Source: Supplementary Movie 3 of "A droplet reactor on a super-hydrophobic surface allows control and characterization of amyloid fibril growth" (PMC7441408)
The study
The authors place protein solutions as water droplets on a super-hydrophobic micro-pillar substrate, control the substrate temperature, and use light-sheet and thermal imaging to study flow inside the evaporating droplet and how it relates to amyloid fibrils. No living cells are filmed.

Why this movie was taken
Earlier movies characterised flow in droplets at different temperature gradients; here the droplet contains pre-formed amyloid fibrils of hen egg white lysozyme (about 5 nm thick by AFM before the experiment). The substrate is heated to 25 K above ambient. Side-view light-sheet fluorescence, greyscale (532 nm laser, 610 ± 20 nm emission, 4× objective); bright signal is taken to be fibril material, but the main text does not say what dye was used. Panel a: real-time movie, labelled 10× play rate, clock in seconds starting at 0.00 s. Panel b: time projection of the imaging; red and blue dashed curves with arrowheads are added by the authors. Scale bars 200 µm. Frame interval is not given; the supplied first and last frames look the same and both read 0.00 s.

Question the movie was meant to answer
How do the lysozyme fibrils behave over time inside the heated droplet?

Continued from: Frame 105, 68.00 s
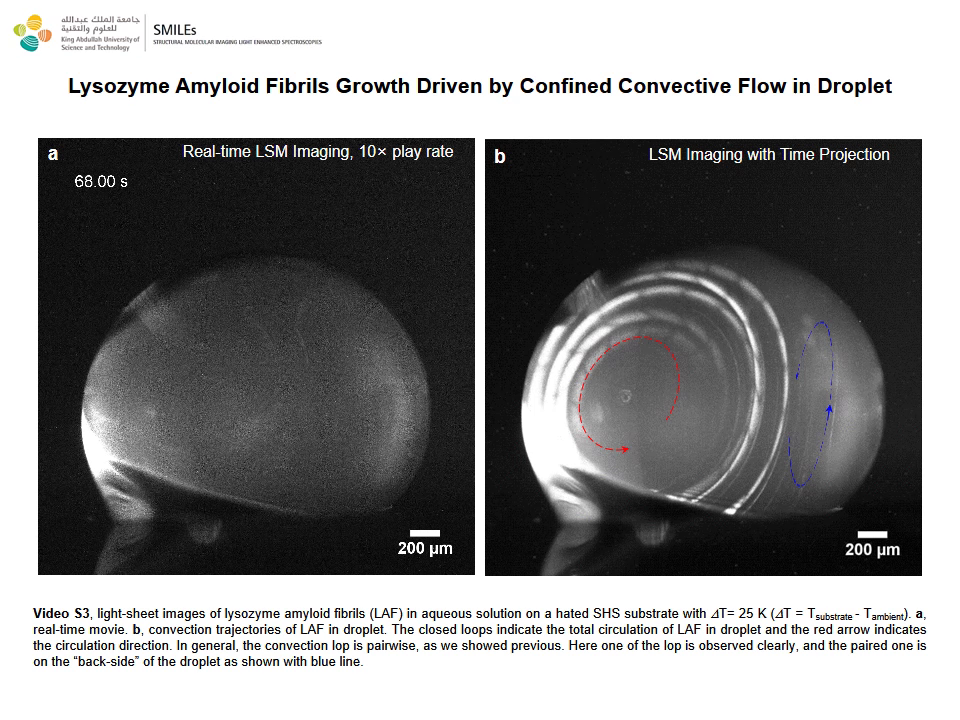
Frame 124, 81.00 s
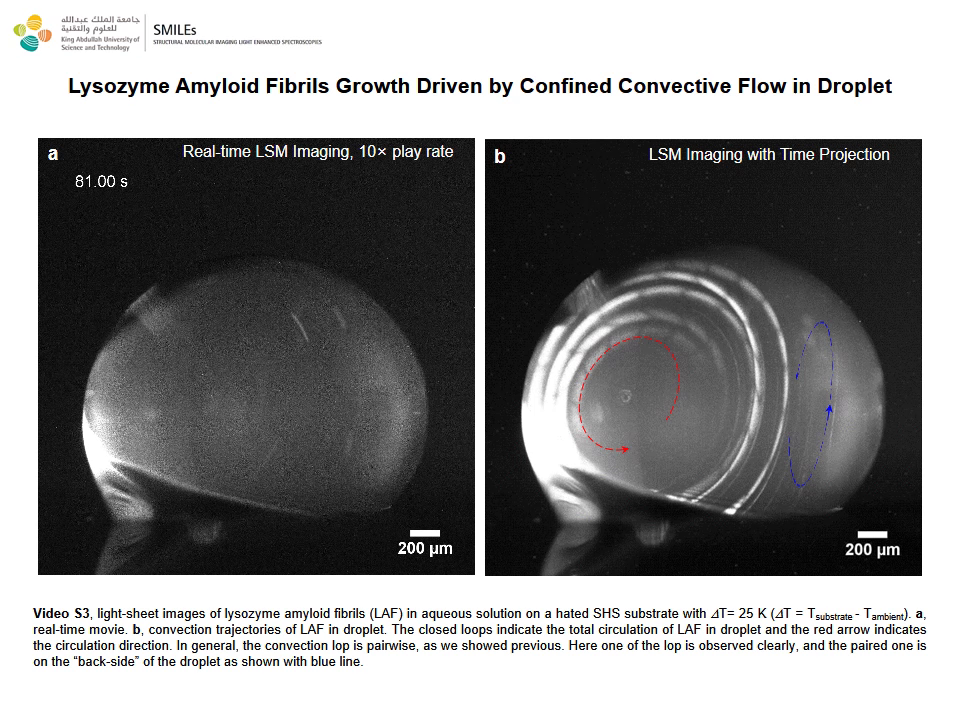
The convective loop has drawn the large fibril aggregate further inward, close to a smaller one, and then brought new, thin aggregates into view. The diffuse patch of 68.00 s rises, brightens as it leans over by 72.00 s, sinks inside the flank and fades low in the loop by 77.00-78.00 s. It crosses the top about 13 s after its previous passage and travels at about 0.2 mm/s, and its trace is only 0.3-0.4 mm long. At 72.00-76.00 s the small inner-loop aggregate trails just inside it, some 0.15-0.25 mm away. The traces blur together as they dim, but by 81.00 s two faint patches are again visible, so this close approach is not evidence of fusion. Successively smaller loops suggest an inward spiral, perhaps from flow across the sheet.

Two thin streaks then climb side by side. The inner averages about 0.25 mm/s and nearly catches the outer, at 0.2 mm/s or less, by 81.00 s. Both lean toward the apex, as paths of the main loop would.

Their speed difference implies shear of only about 0.2 per second, probably too gentle to align micrometre-long single fibrils, though longer bundles could align. No joining or growth is visible.

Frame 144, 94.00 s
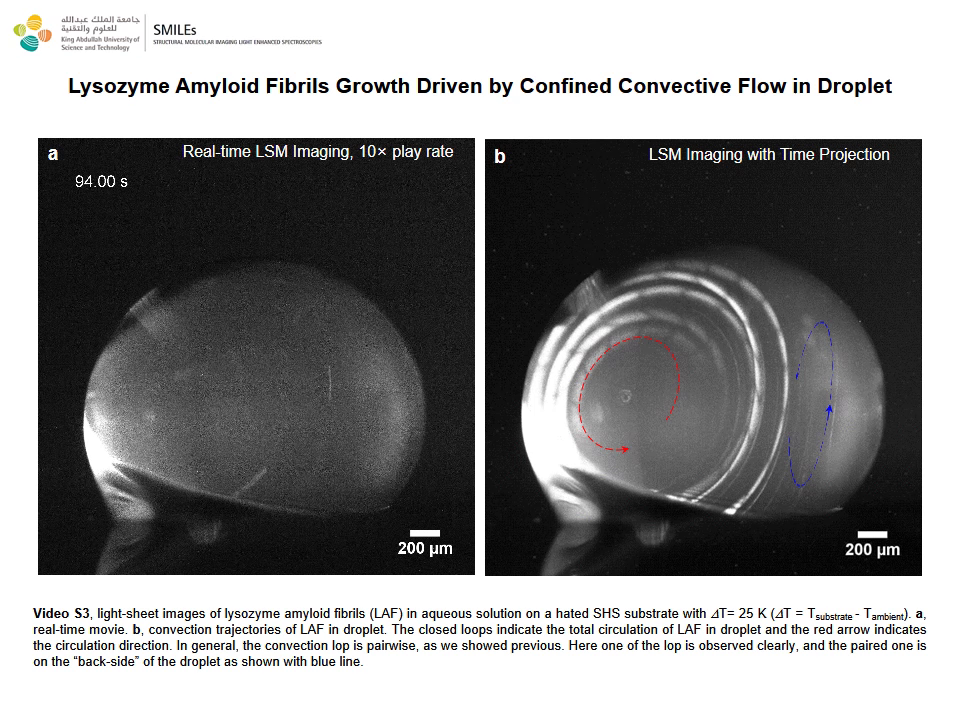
The droplet is losing water while its convective loop keeps aggregates circling, now also close to the vortex core. Two diffuse patches, probably the large aggregate and the small one beside it, move over the top of a small inner loop at 82.00-84.00 s, one behind the other, and sink at 85.00-87.00 s. Only one is distinct from 88.00 s; it rounds the bottom and reaches the top again by 94.00 s, on a loop about 0.4 mm across, at only 0.15 mm/s. Defocus or loss from the sheet could remove the other, so fusion is not shown.

The droplet has narrowed from about 2.43 to 2.28 mm since the start and its apex has dropped. If it shrinks evenly, about 15-20% of the water has gone, so protein left in suspension would be roughly 1.2 times more concentrated. That should make encounters more frequent, but it does not show that fibrils grow.

The inner of the two thin aggregates reaches the apex at 83.00 s, moving at about 0.2 mm/s. A new thin one leaves the base by 91.00 s and climbs at about 0.23 mm/s, its streak matching its travel. At 94.00 s a broader aggregate turns up from the heated base; it is not the one circling near the core. None visibly lengthens.

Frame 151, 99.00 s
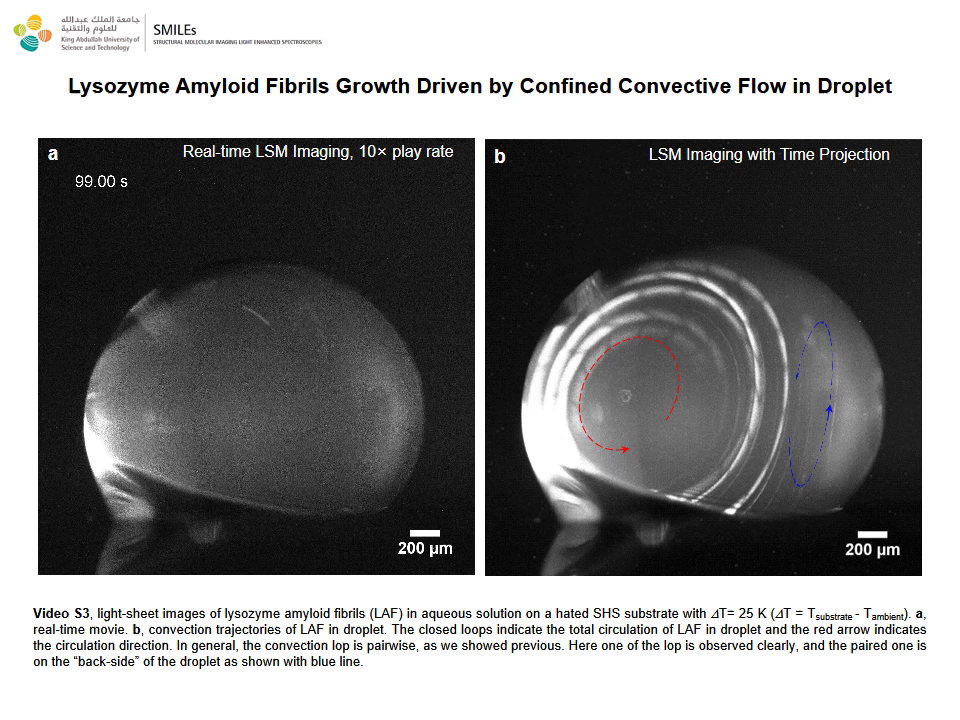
The convective loop carries a compact fibril aggregate from the heated base to the apex in five seconds. The broad trace at 94.00 s sharpens, and each later streak begins almost exactly where the last ended, so streak length equals travel. It shortens from about 0.28 to 0.22 mm only as the aggregate slows near the apex; the aggregate is not visibly breaking up or growing.

The thin aggregate farther out slows from about 0.2 to 0.16 mm/s before fading below the free surface by 98.00 s. The inner one therefore still travels faster, and both decelerate on approaching the top, again compatible with a dragging interface, though spreading flow or motion out of the sheet would do the same.

The loop may be weakening: early aggregates on similar outer paths reached 0.35-0.4 mm/s. Smaller droplet height or reduced internal temperature differences could lessen buoyancy. Meanwhile the diffuse aggregate near the core sinks at 95.00-97.00 s and rounds the bottom of its small loop by 99.00 s, close to where it was about 10 s earlier. Probably the large aggregate, it is still circulating, so the climber is a different one.

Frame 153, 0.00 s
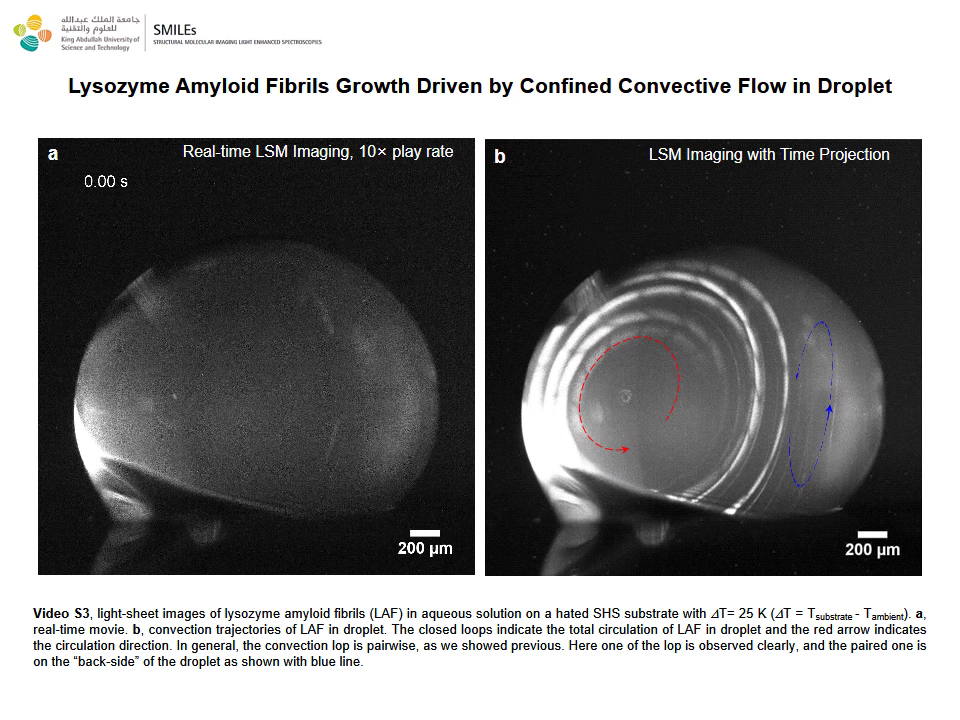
The droplet has not refilled and its aggregates have not returned: the clock has gone back to 0.00 s, so this is the opening state again, with the same core speck and two faint far-flank streaks. No new biology happens here, but start and end can be compared directly.

Over 99 s evaporation narrowed the droplet from about 2.4 to 2.25 mm and lowered its apex by roughly 0.15 mm, while the base barely moved. Both dimensions shrank by about 7-8%, so close to 20% of the water was probably lost. The interior looks slightly brighter at the end, as mild concentration of the protein would produce, though lighting could do the same.

Overall, the movie shows convection repeatedly carrying lysozyme fibril aggregates past the warm base and the free surface, with the largest one apparently moving to ever smaller and quicker circuits. Despite the "growth" in its title, no aggregate visibly lengthened and no joining could be established; growth of single fibrils would be unresolvable here and needs other evidence, such as AFM afterwards.

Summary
The droplet holds a convective loop that carries lysozyme fibril aggregates around it, probably driven by the warm base and evaporating surface. Single fibrils, about 5 nm thick, are unresolvable, so moving bright traces are probably aggregates or bundles. They rise from the base, cross the apex, sink along one flank and return along the base. Buoyancy or surface tension could drive this; no temperature is recorded, and direction alone does not decide.

By 5 s, small aggregates moved at about 0.4 mm/s, and motion during exposure explained most of each streak's length. A core speck circled in about 7 s until it was lost near 30 s. One bright aggregate could be followed through most of the movie: it passed over the top at about 13, 31, 46, 59 and 72 s, on smaller loops and in shorter circuits (18, 15, 13 and 13 s), and probably at 84 and 94 s near the core, now dim and slow. Smaller aggregates followed nested paths until 99 s. Meanwhile the droplet narrowed by about 7%, probably losing close to 20% of its water. The final 0.00 s frame repeats the opening state.

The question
The movie answers this partly. It clearly shows that aggregated fibril material recirculates rather than settling: a small aggregate makes a whole circuit in view from 41 to 52 s, and the bright one is seen sinking, skimming the base and rising again at 49-55 s. Side-by-side streaks at 81 s show different speeds on neighbouring paths.

It does not show growth. No aggregate visibly lengthened, no joining was established, and streak length mostly followed travel per exposure. Growth of single fibrils could occur unseen. The authors' paired cell, which their caption places at the back of the droplet, is unconfirmed here, because aggregates on the far flank leaned toward the apex at 35, 64 and 81 s, as an outer path of the main loop would. Their Supplementary Movie 2, with the same heating, does show two cells flanking the droplet's axis, so a pair is plausible.

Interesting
The large aggregate's top passages came steadily closer to the vortex core, from about 0.9 mm away at 13 s to 0.4 mm at 72 s. Three-dimensional flow may spiral aggregates inward, concentrating them where encounters are likelier. I am fairly confident of the pattern to 72 s, less of the aggregate's identity afterwards, when it is diffuse. Volumetric tracking alongside inert beads would separate flow from aggregate behaviour.

At 72-76 s the large aggregate and a small one came within about 0.2 mm of each other, and two faint patches then circled together at 81-87 s before only one stayed distinct. They may have joined, or one may have left the light sheet; confidence in joining is low. Two-colour labelled aggregates imaged in several planes would tell.

Several aggregates slowed near the free surface, notably by 13 s and at 98-99 s, though one did not at 49 s. Lysozyme or fibrils may form a film that drags the interface, and air-water surfaces can promote amyloid assembly in other systems (PMC4989184). My confidence is low; surfactant addition, interfacial rheology and protein-free droplets with beads would test it. The bright streak's extra length over its travel is about its own breadth, so it gives no evidence of a long, flow-aligned bundle; shorter exposures with polarised imaging, plus AFM of recovered material, would test alignment and growth.

